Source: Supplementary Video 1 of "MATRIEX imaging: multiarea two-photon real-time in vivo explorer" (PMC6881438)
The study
The authors place several miniature GRIN-lens objectives under one low-magnification dry objective, so that a conventional single-beam two-photon microscope can scan separate brain areas at different depths in the same frame, in living mice.

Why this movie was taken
It is the example, from one animal, of a recording of spontaneous activity. Neurons carry the calcium indicator GCaMP6f (shown in grey, brighter when calcium rises). Each white circle is the field under one lens, about 0.2 mm wide: V1 (primary visual cortex, top right), M1 (primary motor cortex, bottom right) and CA1 (hippocampus, left; opposite hemisphere, reached after removing the overlying cortex). The 50 µm bar applies inside the circles only; the real distances between regions are millimetres. Recordings were made at 10 frames per second for 300 s; no clock is printed, and playback speed and how much of the recording is shown are not stated. Mice were recorded anaesthetised or awake; which state this is, is not stated.

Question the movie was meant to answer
Can the fluorescence of individual neurons be followed over time in the three regions at once, and what does it do in each?

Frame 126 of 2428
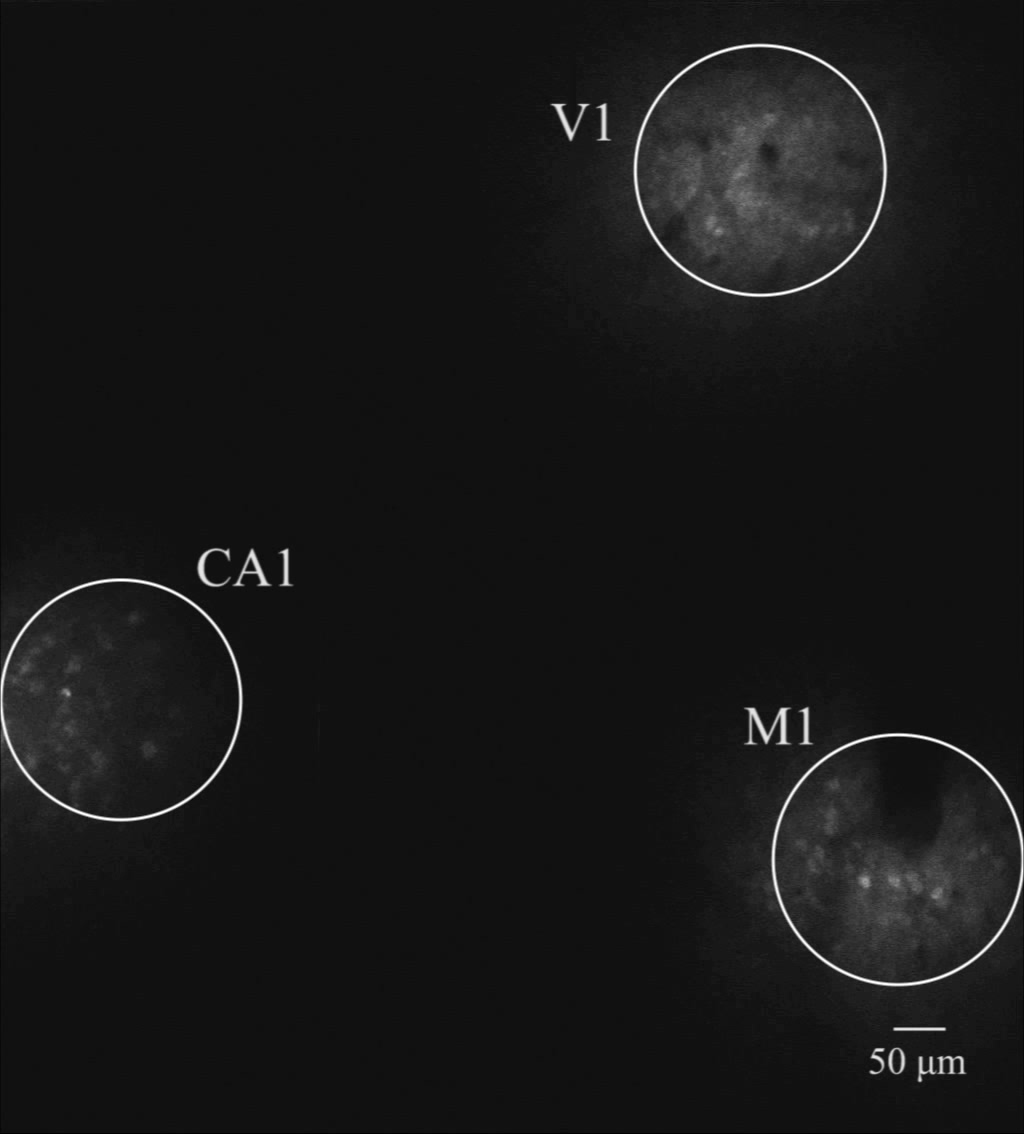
Three populations of neurons in one living mouse brain are being sampled together: V1, which processes visual input, M1, which helps generate movement, and hippocampal CA1, which serves spatial and episodic memory. An "Anesthetized state" card comes just before the tissue appears, so this should be activity under anaesthesia. When a neuron fires, voltage-gated channels admit calcium, which binds GCaMP6f and brightens it; in other work GCaMP6f responds in about 40 ms but somatic transients last about a second (PMC6593119), so it reports spiking slowly and indirectly. With no imposed stimulus, the recording asks which cells each circuit activates by itself, and whether cells fire singly or together.

At this moment V1 has a diffuse glow with few distinct cell bodies, probably calcium indicator in intermingled dendrites and axons; its small dark gaps are probably vessels or unlabelled cells. M1 shows several bright somata in a loose row beside a large dark notch, most likely a blood vessel that absorbs light and holds no indicator. CA1 has scattered dim somata, mostly on one side, and one small, much brighter spot, perhaps because the curved pyramidal layer crosses the focal plane obliquely.

One frame cannot separate a firing neuron from one that expresses more GCaMP6f or has filled its nucleus with it. Only brightening and decay in later frames will show which are active.

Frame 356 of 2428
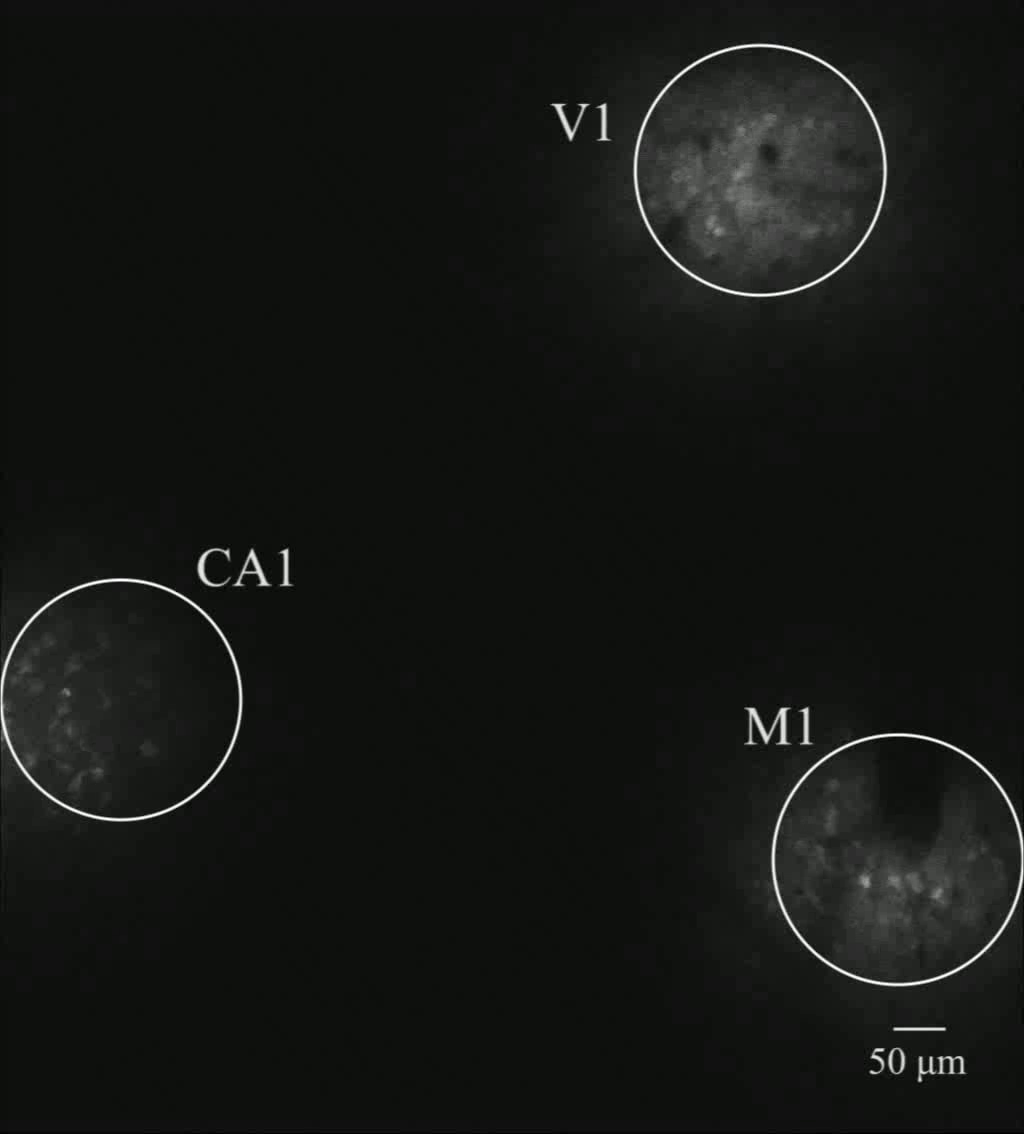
Single neurons in all three regions are now showing brief calcium rises, as expected if a few cells at a time fire short bursts. In M1 one soma near the edge of the field, away from the bright row, rises by about two thirds and fades. Later a V1 soma flares by a similar amount and is gone by the current frame, which shows a faint ring-like soma close by, consistent with GCaMP6f kept out of the nucleus.

CA1 changes most: different somata brighten at different moments, the field quiets, then several brighten together, one doubling, before dimming. The small bright CA1 spot fades within ten frames of the start and then flares again twice, so it is an active cell. The M1 row stays bright, which favours high indicator content, but one of its somata rises briefly by about a third as the V1 soma flares. Row cells are therefore active as well as well filled.

The diffuse glow of V1 also rises briefly more than once, early and again in mid-interval, and M1's glow rises with it by about 3–6% while CA1's hardly moves. Laser power would have lifted all three, so shared cortical input to both areas is possible, although common brain movement is not excluded.

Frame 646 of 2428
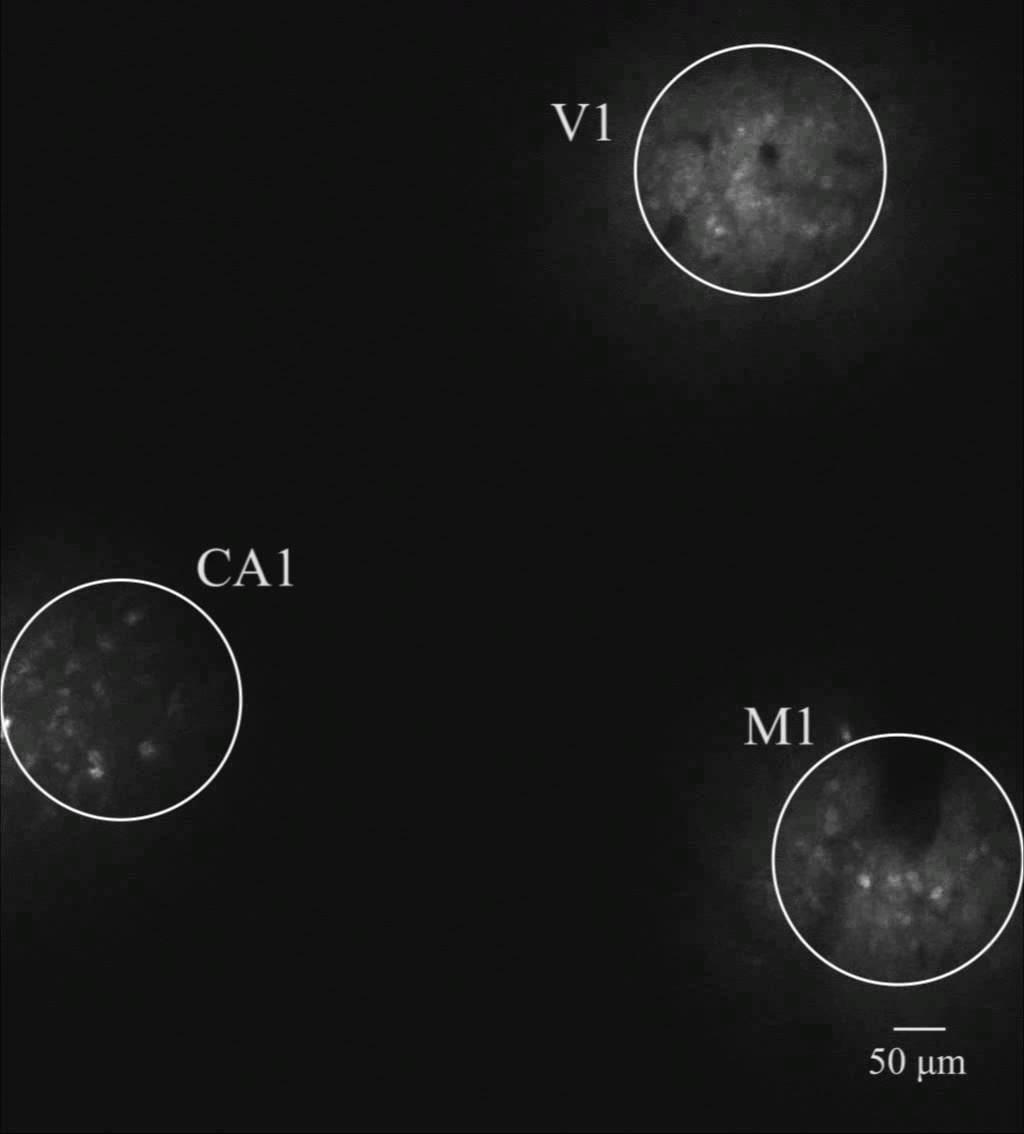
CA1 remains the most changeable of the three regions, and its activity passes among small, shifting sets of neurons rather than lighting the whole population. An isolated soma flares and dims, then one in a close cluster brightens strongly. Its immediate neighbours take over while others join more weakly, and by the current frame they have dimmed as a soma at the field's edge lights up. Shared input or local recurrent drive could recruit neighbours in turn, but so could independent bursts. In other work CA1 pyramidal cells often fire in bursts, which would give large calcium rises like these. Some CA1 somata away from the crowded side show clearly only when active, so part of that apparent emptiness was quiet cells.

The cortex is active too. V1 has brief flares in at least three separate somata, by roughly 30–50%, including the cell of the earlier flare and one beside a persistently bright adjacent pair. That last flare comes with a short rise of the diffuse glow, about 6% in both V1 and M1 but only 1% in CA1, so many dendrites and axons in the two cortical areas probably shared an input. In M1 three edge somata flare in quick succession, then one just beyond the marked field rises, peaks at more than twice its resting brightness and is already declining at the end.

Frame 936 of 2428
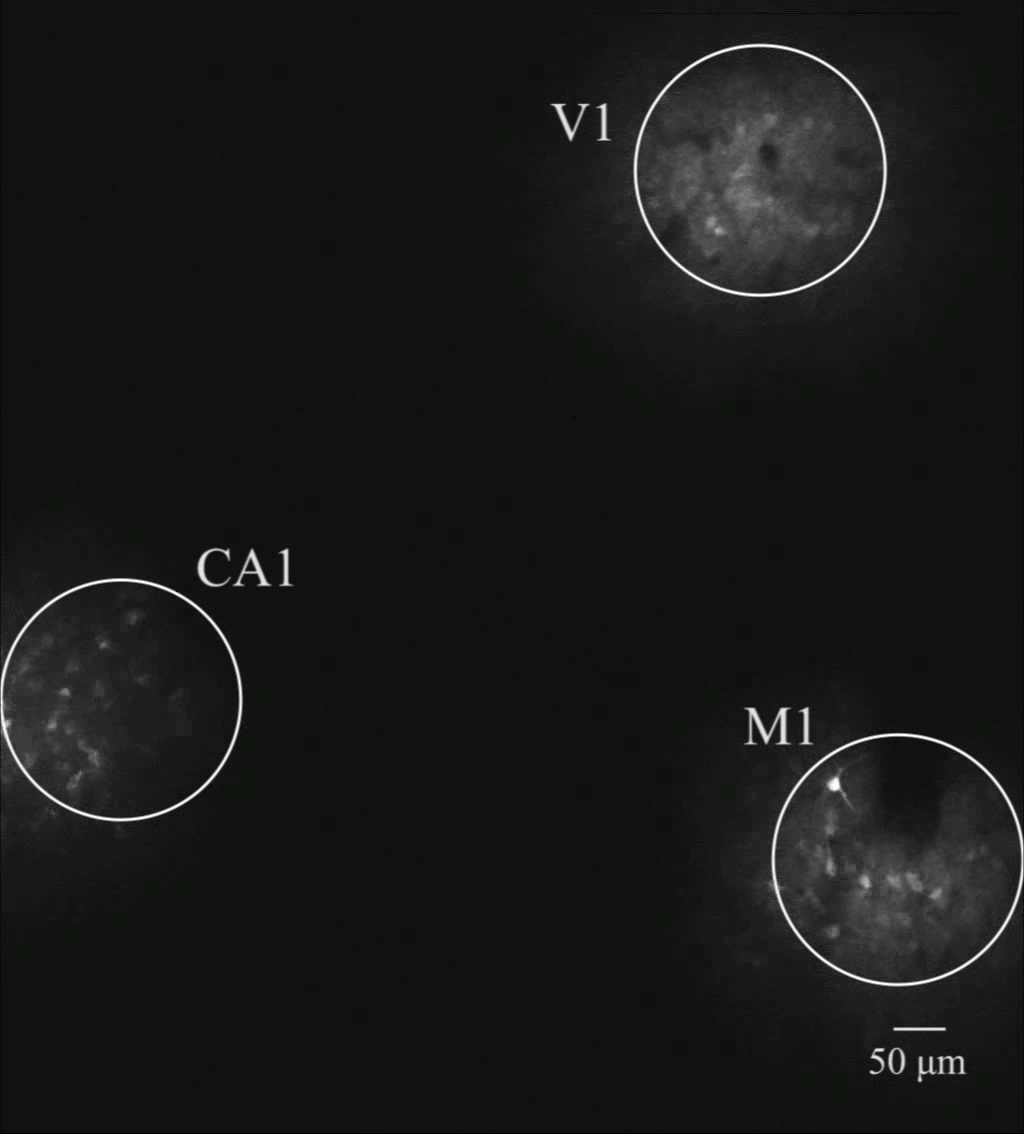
M1 now produces its strongest event so far: late in the interval a soma that had been dim flares to more than three times its resting brightness, and a thin curved process, probably a dendrite, lights up with it. Calcium has therefore probably risen in the process as well as the cell body. A burst of spikes invading the dendrites would do this, though a dendritic calcium spike could contribute. Two somata on the same side follow within about twenty frames, one more than doubling, and are already declining, while a lower one is still rising; this suggests shared input or local excitation recruiting part of the network. Another edge soma had already flared twice, so M1 was not silent beforehand. The bright row and vessel-like notch hold their place, which argues against a focus shift. The soma just outside the field has faded.

CA1 keeps switching among small sets of cells: a clustered group flares, activity shifts, the field dims, then several somata brighten moderately as M1 flares. V1 has single-soma flares of its own, two close together in mid-interval and one, by about a third, as the M1 group peaks. One overlap could be chance. Earlier, the diffuse glow of V1 and M1 again rises and falls together, by about 5%, with much less in CA1.

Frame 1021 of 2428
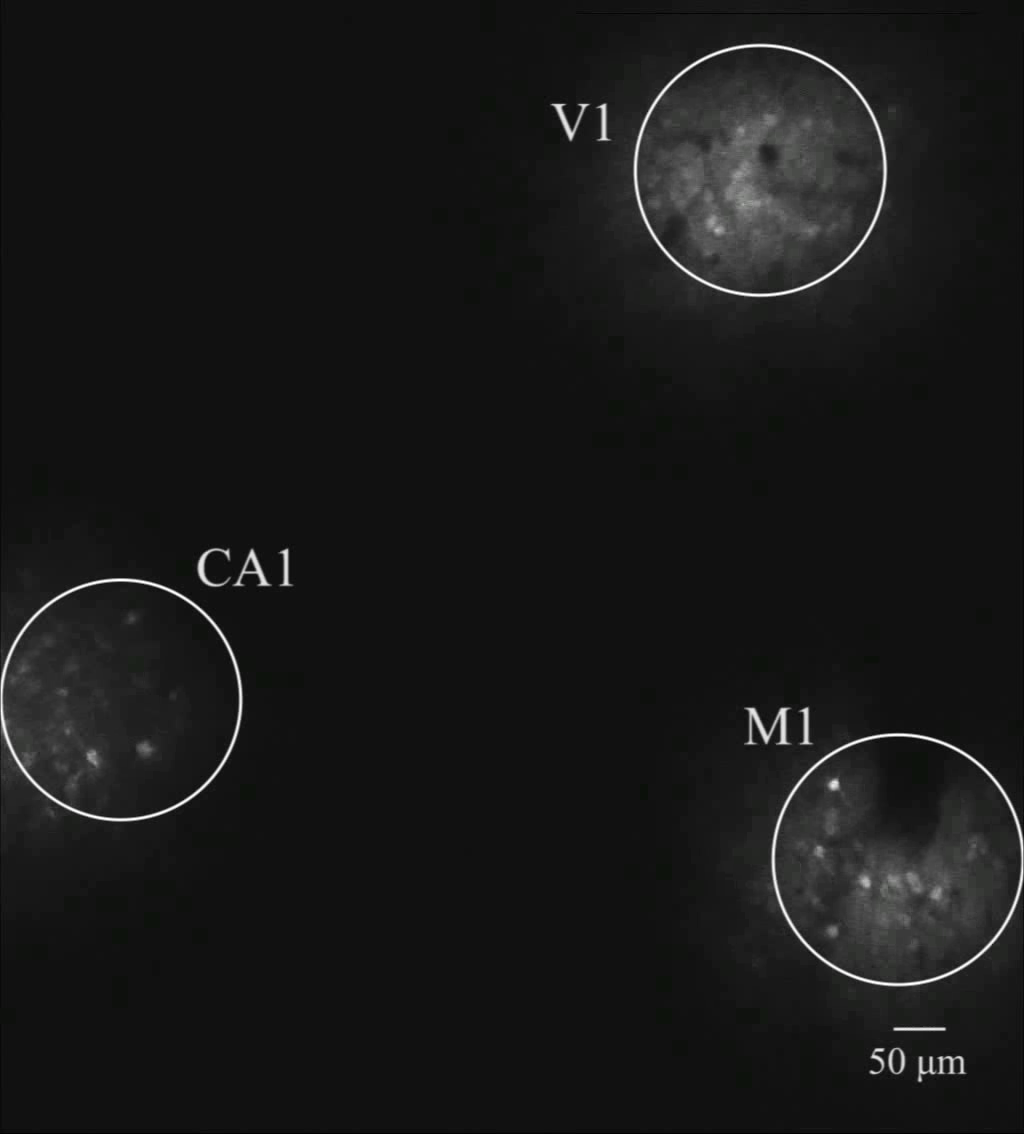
The M1 neuron that flared holds its calcium high for most of this interval, at the top of the display range, and only then starts to fall. Its dendrite-like process remains visible for the first half and then sinks into the background while the soma is still at its ceiling. Thin processes have a high surface-to-volume ratio and can clear calcium faster, although a weak signal there would also vanish sooner. A plateau this long is probably kept up by continued spiking, though indicator saturation or slow clearance could contribute. The companions nearest it have faded early, but a lower soma on the same side climbs to a plateau that lasts alongside the first cell's, which hints at a common drive, and another neighbour flares separately near the end.

CA1 completes another quiet-to-active cycle: its moderate group activity wanes, a few somata brighten briefly, and the field dims. Several somata then brighten, led by one in the crowded cluster. As that cell passes its peak, a soma on the sparser side flares, again showing that quiet neurons occupy apparently empty tissue.

V1's diffuse glow climbs steeply at the end, by about 8%, and M1's rises about 6% with it while CA1's rises only about 2%. Tissue structures hold their places, so a shared calcium rise in the two cortical areas is the likelier reading, though a small change in depth remains possible.

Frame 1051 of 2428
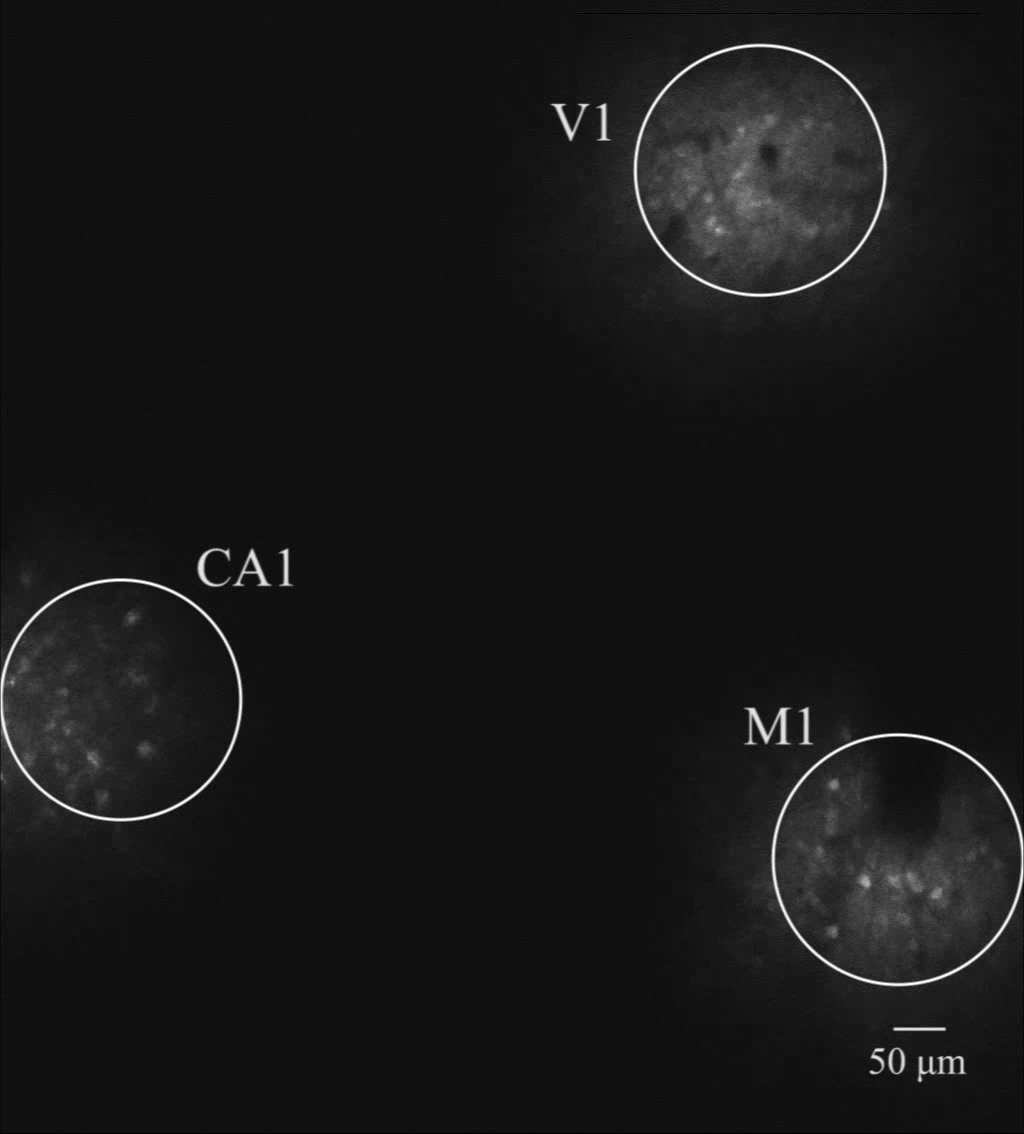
CA1 shifts its active set: the clustered soma and its counterpart on the sparser side stay bright for the first half, then dim, while other somata brighten modestly. Only a minority join, about one in six of the cells that can be made out, including two on the sparser side, one of them near the upper margin, so the brightness of the whole field hardly changes. Common input, or recurrent excitation held in check by inhibition, could give these cells a few spikes each instead of long bursts, and so could independent firing. In other work, CA1 population bursts such as sharp-wave ripples recruit scattered cells, but calcium imaging at 10 frames per second cannot identify them. Because some cells rise as others fall, neither stronger illumination nor a focus shift explains the change.

The M1 neuron that flared keeps dimming toward the level of its neighbours, so its prolonged signal was mostly activity, now waning, with calcium being cleared; the lower soma holds its plateau longer. The bright row persists.

The diffuse glow of V1 falls from its peak early in the interval and M1's falls with it, so the shared rise was a brief event, as a calcium transient across many dendrites and axons would be. Three small V1 somata then brighten by about a fifth to a quarter as the glow sinks.

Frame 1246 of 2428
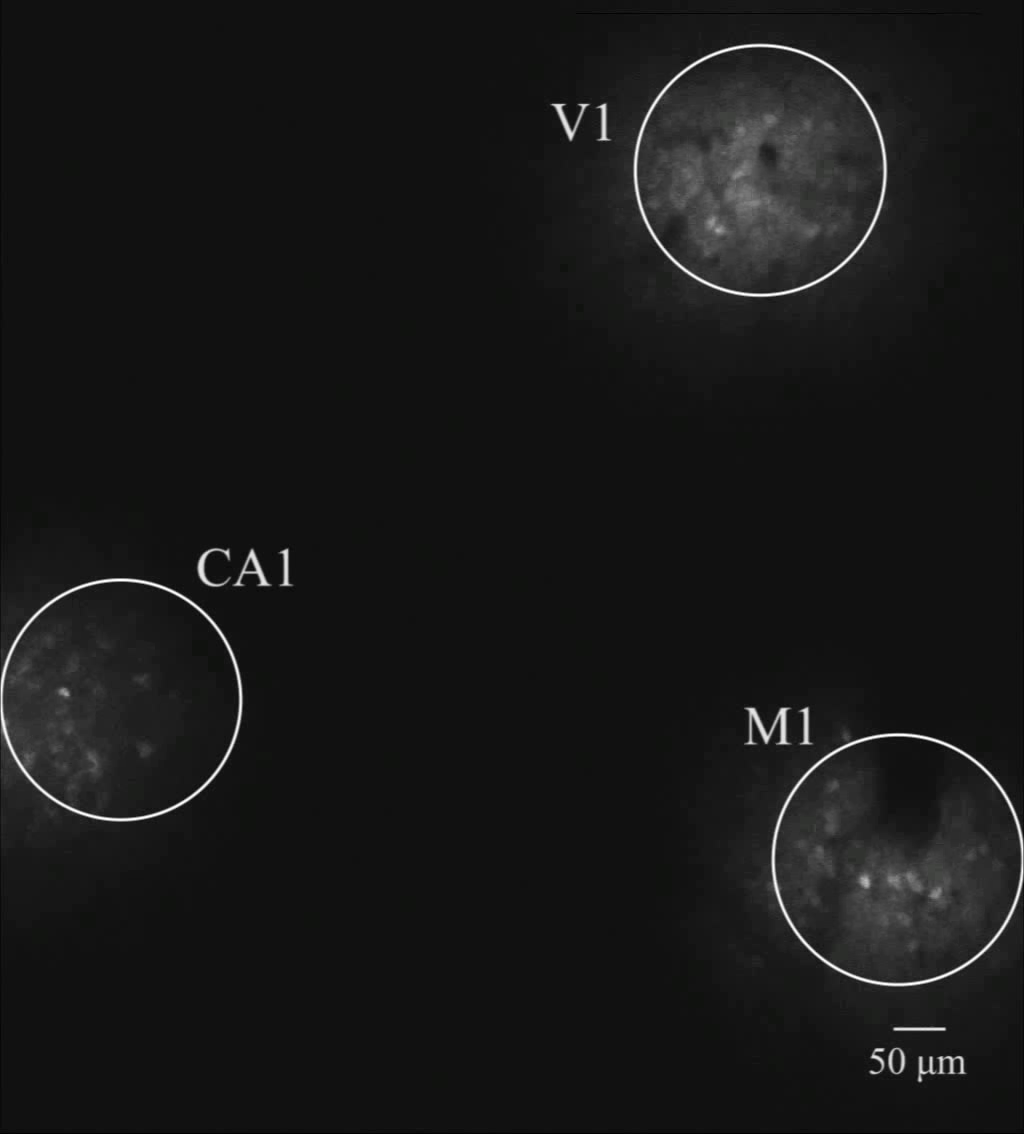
CA1 completes a broader recruitment, a lull, and a new selective episode that ends in a brief group burst. The rise first strengthens, led by several crowded-side somata and one on the sparser side. Most cells then dim, leaving a soma near the upper margin briefly prominent. Activity rebuilds until one cluster cell flares far above the rest while the sparser-side soma is at a low. About ten frames later that soma brightens again, and a group near the lower side, including one at the margin, lights up together and fades. A different compact soma is brightest at the end.

The cluster cell and the sparser-side soma were bright together early but peak apart here, so common input may link them only loosely. Inhibition, spike adaptation or loss of input could end each episode. Cells reappear in place and change independently, which argues against a focus shift.

In M1, two somata bright at the start sink as calcium is cleared, two others flare in mid-interval, one of them doubling, and the soma just beyond the field rises near the end while the row persists. V1 shows a short diffuse rise shared with M1 and not with CA1, then brief flares in at least four separate somata, by about 25–40%. CA1's cycle still has no obvious cortical counterpart.

